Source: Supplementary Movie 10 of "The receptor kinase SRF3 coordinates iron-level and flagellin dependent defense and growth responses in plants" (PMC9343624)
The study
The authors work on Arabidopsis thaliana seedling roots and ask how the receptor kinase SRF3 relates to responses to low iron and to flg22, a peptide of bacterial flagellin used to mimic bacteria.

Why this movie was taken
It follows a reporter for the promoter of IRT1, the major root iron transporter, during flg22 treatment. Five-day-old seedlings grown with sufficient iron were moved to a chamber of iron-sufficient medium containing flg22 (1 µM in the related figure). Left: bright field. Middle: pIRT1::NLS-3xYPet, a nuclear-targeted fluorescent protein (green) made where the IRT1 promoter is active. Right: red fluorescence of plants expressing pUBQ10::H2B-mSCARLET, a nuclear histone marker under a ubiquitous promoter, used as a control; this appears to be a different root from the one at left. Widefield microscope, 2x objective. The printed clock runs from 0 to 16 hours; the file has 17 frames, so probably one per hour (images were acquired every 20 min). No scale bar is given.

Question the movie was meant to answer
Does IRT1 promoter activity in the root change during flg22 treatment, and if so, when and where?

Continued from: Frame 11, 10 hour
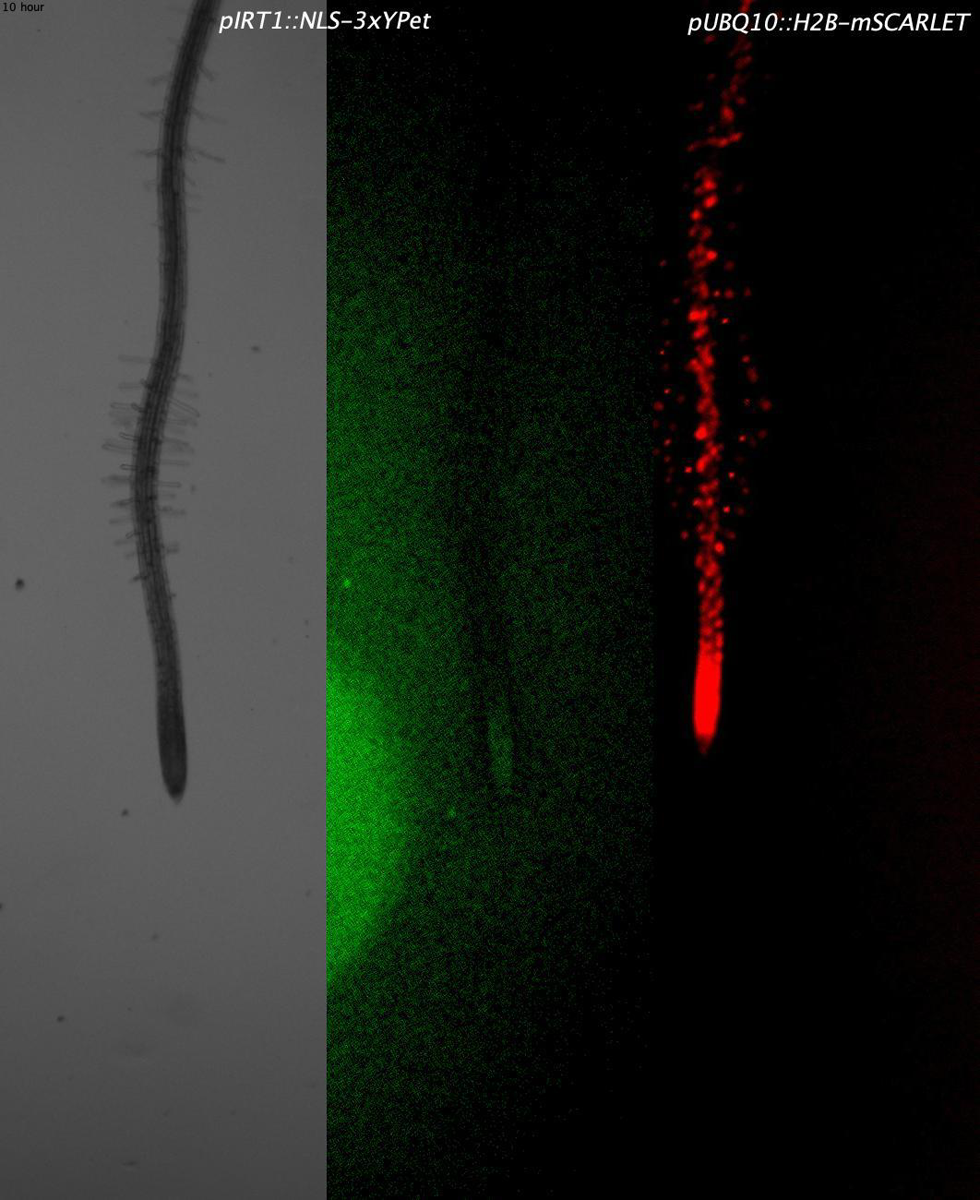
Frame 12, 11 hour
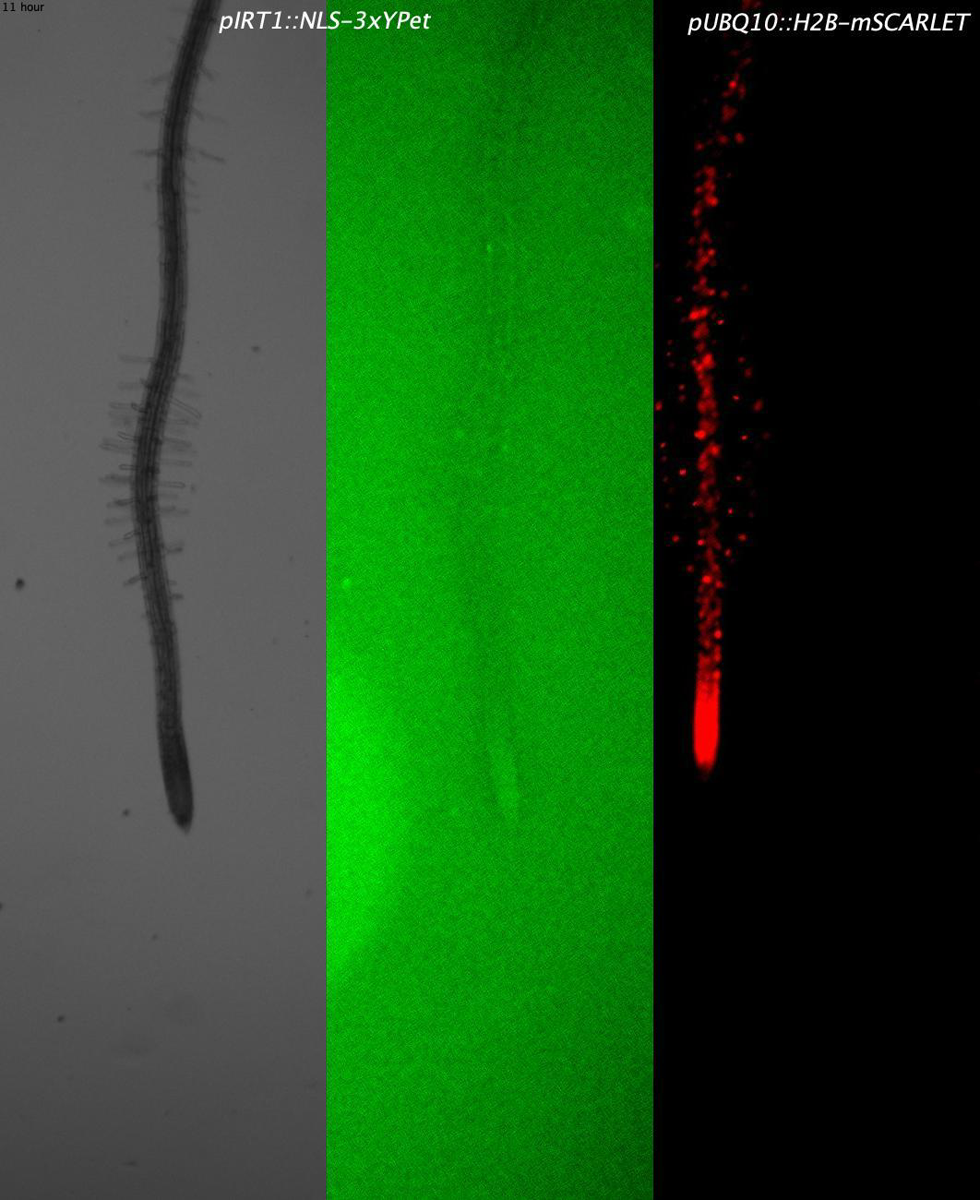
The IRT1 promoter may be showing its first sign of activity in the differentiation zone. A few faint YPet-channel points now lie along the older, sparsely haired segment and among the young root hairs, where nuclei of IRT1-expressing epidermis would be expected. The whole channel has brightened again, so a raised display level could have revealed weak, pre-existing signal. However, the 8-hour brightening showed no such points, which leaves room for real accumulation. If they persist and strengthen in place, they would support late induction, with transcription starting earlier than visible YPet. For now they are candidates, not established positive nuclei.

The meristem signal moves with the tip and is no more distinct from its surroundings, so it gives no evidence of induction there.

Both roots keep elongating at about their earlier pace, and young hairs lengthen slightly, so growth continues after 11 hours of flg22. The control's mature H2B-mSCARLET nuclei dim modestly, within their earlier fluctuation, with no matching increase to the YPet points.

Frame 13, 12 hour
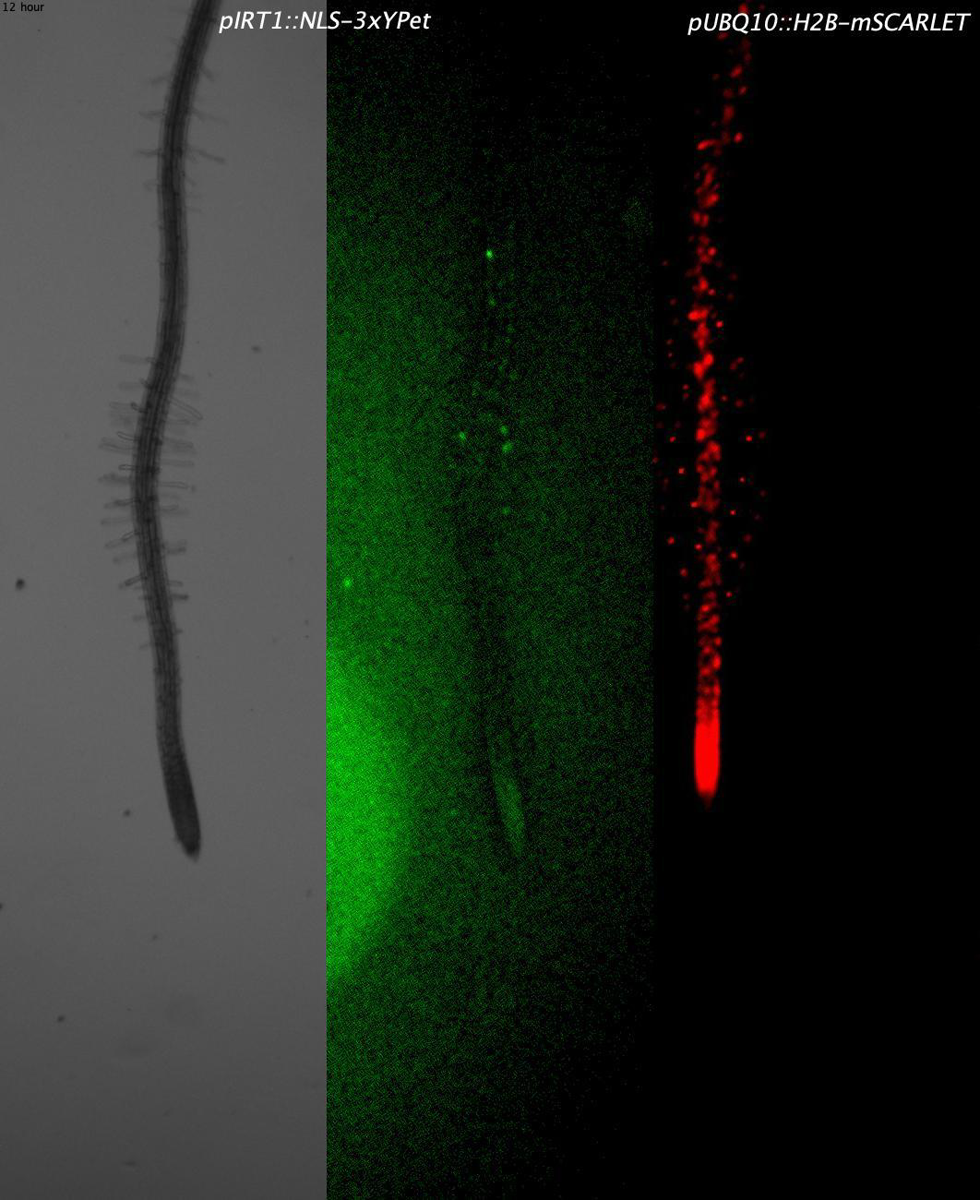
The IRT1 promoter now appears active in a few cells of the differentiation zone. The 11-hour candidates persist at nearly the same places and stand out sharply: one along the older, sparsely haired segment, with fainter points in rows nearby, and several among the young hairs. Falling medium glow improves contrast, but similarly low background at 9 and 10 hours revealed no distinct points, and the nuclei gain far more than a fixed fluorescent particle in the medium, so YPet has probably accumulated in nuclei. Some points beside the young hairs lie at or just outside the root's flank, suggesting hair-cell nuclei, although single cells are not resolved. Their nearly fixed positions fit cells that have finished elongating.

Given YPet's delay, transcription probably rose hours earlier. The response is patchy, with no nuclear points in the elongation zone, and the meristem's diffuse signal remains ambiguous. The study's companion root in iron-sufficient medium without flg22 shows no positive nuclei at this time or later, which makes a simple effect of time in the chamber less likely, though it is a single root. Both roots keep elongating, the reporter root at about three quarters of its peak pace at 5 to 7 hours.

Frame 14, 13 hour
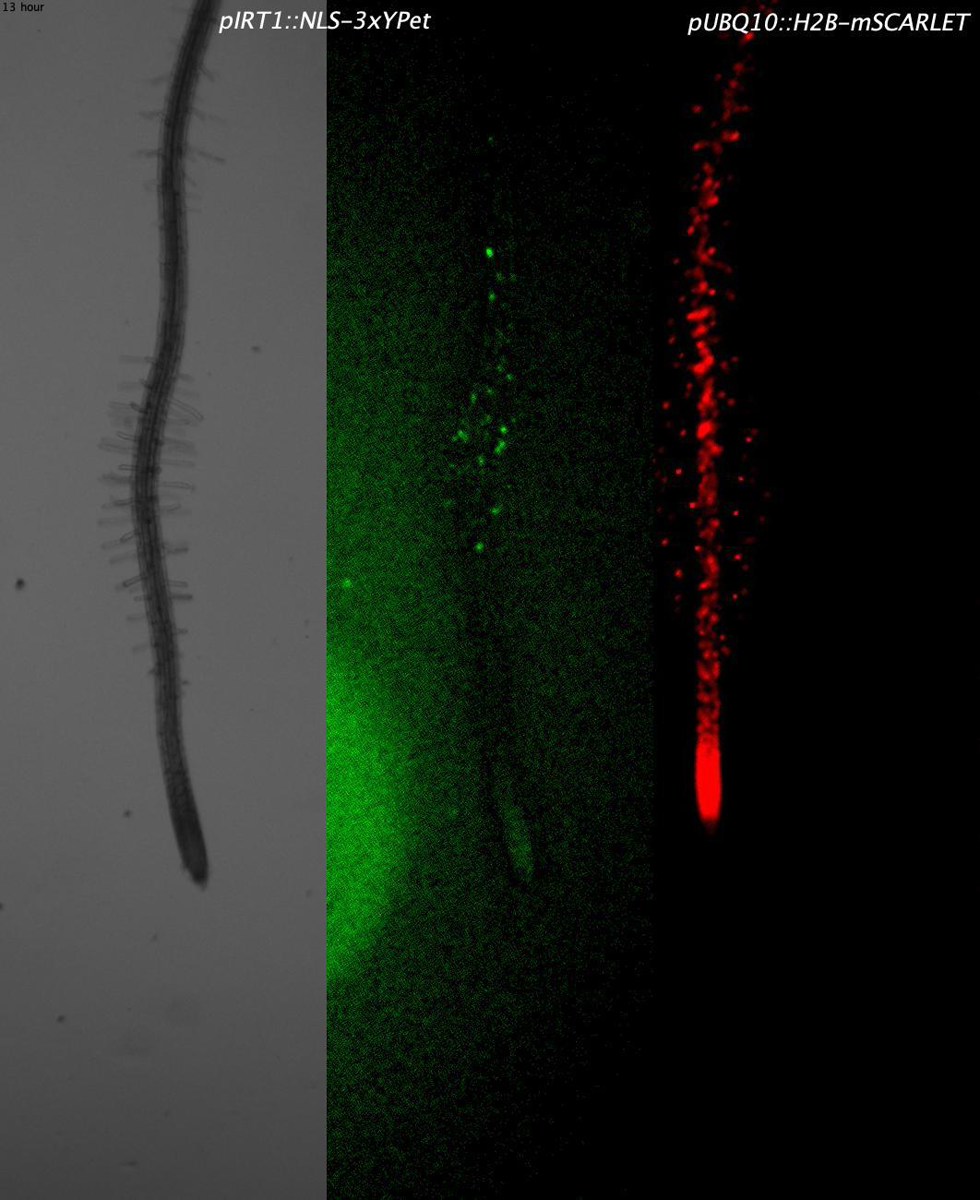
The IRT1 promoter response is recruiting more cells in the differentiation zone. YPet-positive nuclei have multiplied within the hour, from a handful to about twenty clear ones, mostly among the longer young hairs, while several seen at 12 hours persist or brighten. One faint nucleus also appears farther shootward, beside the oldest hairs. The medium glow and the meristem signal both dim slightly, so a display change cannot explain the increase. This makes real late activation considerably more secure.

The positive region now reaches a little further tipward, but cells bearing the shortest, newest hairs remain negative, as does the elongation zone. Competence to activate IRT1 may come with epidermal maturity, or younger cells may simply have had less time to accumulate YPet. The scattered pattern suggests cells cross the detection threshold at different times, and some points outside the flank support hair-cell nuclei.

H2B-mSCARLET shows no matching increase, and both roots keep elongating, so the response arises without growth arrest. The companion iron-sufficient root without flg22 stays negative at this hour, which favours flg22 as the trigger, though one root of each cannot establish it.

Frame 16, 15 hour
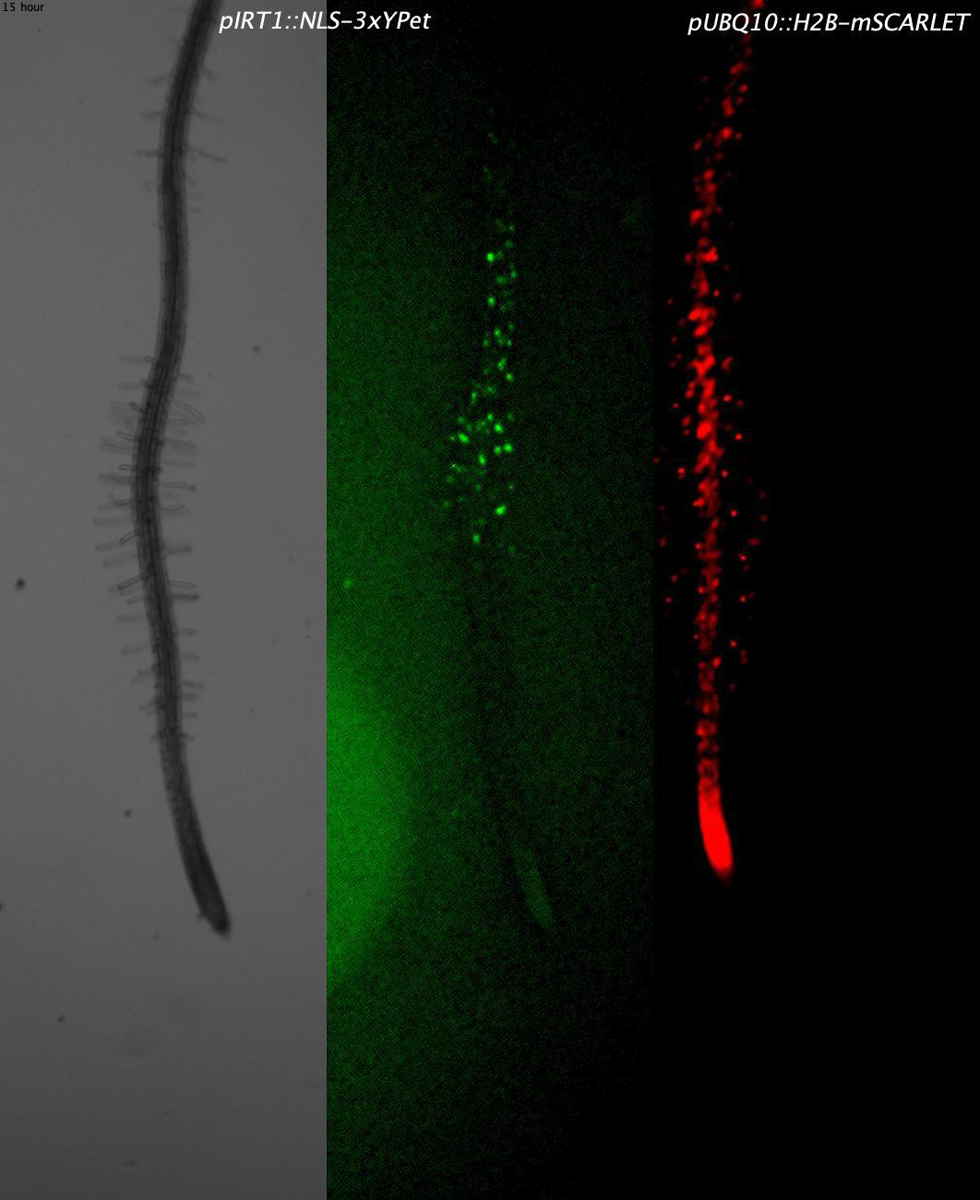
The IRT1 promoter response is spreading and strengthening in the differentiation zone, mainly shootward. The older, sparsely haired segment, which had few positive cells at 13 hours, now carries many YPet-positive nuclei in loose lengthwise rows, as epidermal files would produce. Nuclei among the longer young hairs also multiply and brighten over the two hours, while the meristem signal stays faint and a fixed fluorescent particle in the medium dims, so YPet is still accumulating.

The tipward limit stays with nearly the same cells even as the tip advances and new hairs emerge. The gap between positive cells and tip therefore widens by nearly two root widths. This weakens a simple maturity threshold; the younger cells may need longer exposure, or may differ because they developed after transfer. In the companion low-iron root, by contrast, the limit moves forward with the tip late in the movie.

H2B-mSCARLET fluctuates modestly without comparable recruitment. Both roots keep elongating, so IRT1 activation is not accompanied by growth arrest. With the companion root without flg22 still negative, time in the chamber is a weak explanation, but flg22 could act directly or by altering iron status.

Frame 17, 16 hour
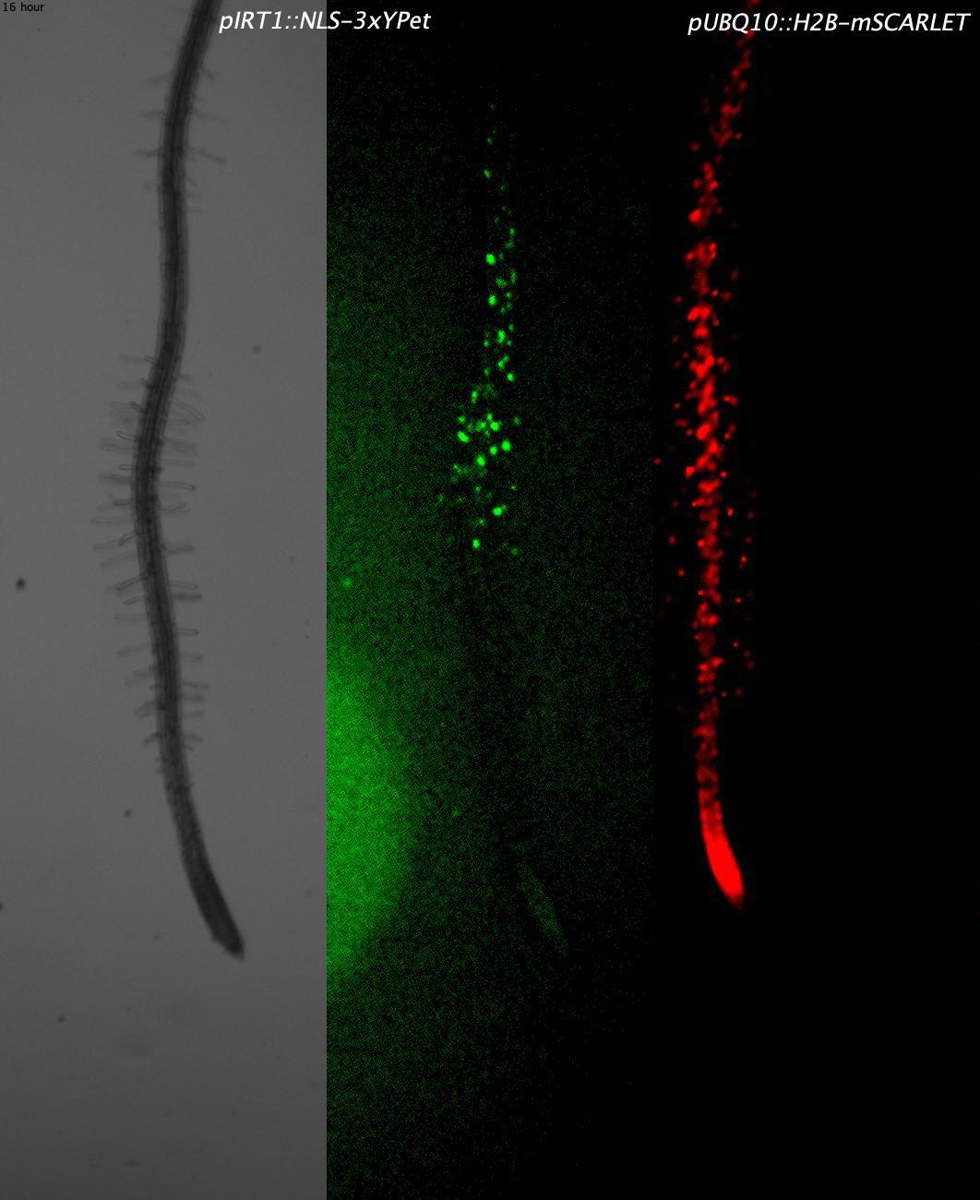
IRT1 reporter output is still rising at the end of the movie, but now mostly by strengthening in cells already positive rather than by recruiting a new region. Many YPet nuclei in the older segment and among the longer young hairs brighten in place. Part of this is display contrast, since a fixed fluorescent particle brightens too, but the nuclei gain somewhat more, and many are now saturated. A few weak shootward nuclei become clearer. The tipward limit stays with the same cells, and the younger hair-bearing epidermis remains negative as the tip moves on.

Stable YPet would integrate earlier transcription, so this brightness does not show that the promoter is still accelerating. H2B-mSCARLET again only fluctuates. Both roots keep elongating; the reporter root is about one third below its peak pace, but the companion root without flg22 slows even more by this age of recording, so this slowing is not specific to flg22.

Overall, this root shows late, patchy IRT1 activation in mature tissue, visible from about 11 to 12 hours despite sufficient iron in the medium. The companion root without flg22 shows none in 16 hours, so an flg22-triggered change in iron signalling or local iron status is the more likely cause, with one root per condition as the limit.

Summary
A growing root adds cells at its meristem, lengthens them in the elongation zone and matures them behind it. There, hair-bearing epidermis normally hosts IRT1, the ferrous iron importer. Under flg22 both roots kept growing for 16 hours. The reporter root grew about one root width per hour at first, 1.4 at 5 to 7 hours and just under one at the end; a companion iron-sufficient root without flg22 began nearly twice as fast but slowed more. A fresh cluster of hairs was present by 6 hours, and new hairs kept emerging behind the tip. The IRT1 promoter gave no distinct nuclear YPet through 10 hours. Candidate nuclei appeared at 11 hours and were clear at 12. They multiplied to about twenty at 13, mostly among the longer young hairs, filled the older, sparsely haired segment by 15 and mostly brightened in place by 16. Because YPet must be made and mature, transcription probably rose earlier. The newest hair-bearing epidermis and the elongation zone stayed negative. A diffuse meristem signal was never resolved, but it also occurs without flg22. H2B-mSCARLET fluctuated without a comparable rise.

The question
Yes, IRT1 promoter activity rises during the treatment, late and locally. The 8-hour frame, where the root is clear of the black floor, has no positive nuclei; 11 hours has candidates, 12 to 13 hours make activation secure, and 15 to 16 hours show its spread and strengthening in differentiated tissue. Display contrast varies but cannot explain nuclei multiplying at nearly fixed places. This movie alone cannot name the cause, but the study's companion movies help: the same reporter in iron-sufficient medium without flg22 shows no positive nuclei in 16 hours, while in low iron they emerge at about 4 to 6 hours and become more numerous. Time in the chamber is therefore an unlikely cause, and flg22 the likely one, with one reporter root per condition. From other work, IRT1 needs 12 to 24 hours to reach high levels and can be repressed on perception of microbial patterns (PMC13666039), and root bacteria can raise it despite sufficient iron (PMC6639660). Most of the root lies at the black floor at 4 to 7 hours, so weak early activity, or an early decrease, would be invisible.

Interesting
First, the positive cells form a band. Its tipward edge lies beyond the tip's starting position, so those cells were probably still meristematic or elongating at transfer, while the oldest hair zone stays mostly negative. The edge stays with the same cells from 13 hours, whereas in the companion low-iron root it moves forward with the tip between 11 and 16 hours. This suggests that flg22 marks cells of a certain stage at exposure rather than every cell that matures. I am fairly confident of the band and unsure of the cause. Staggered flg22 additions with cell tracking would test this.

Second, the sparsely haired segment lay just behind the elongation zone at transfer and never filled with hairs, yet later activated IRT1. Bare segments also appear in the companion iron-sufficient and low-iron roots, so transfer rather than flg22 probably interrupts hair formation, without blocking IRT1 competence. Comparing its length across many roots, with *fls2* mutants, would show whether flg22 adds to it.

Third, in the control, outlying H2B-mSCARLET nuclei first appear at about 5 to 6 hours and move farther out until about 10. Their zone then shifts tipward as the root grows, and fewer lie far out in older regions by 16 hours. Nuclei probably enter growing hairs and may later move back. Focus could contribute, although overall nuclear brightness does not fall, so confidence is moderate. Confocal tracking with a membrane marker would decide.

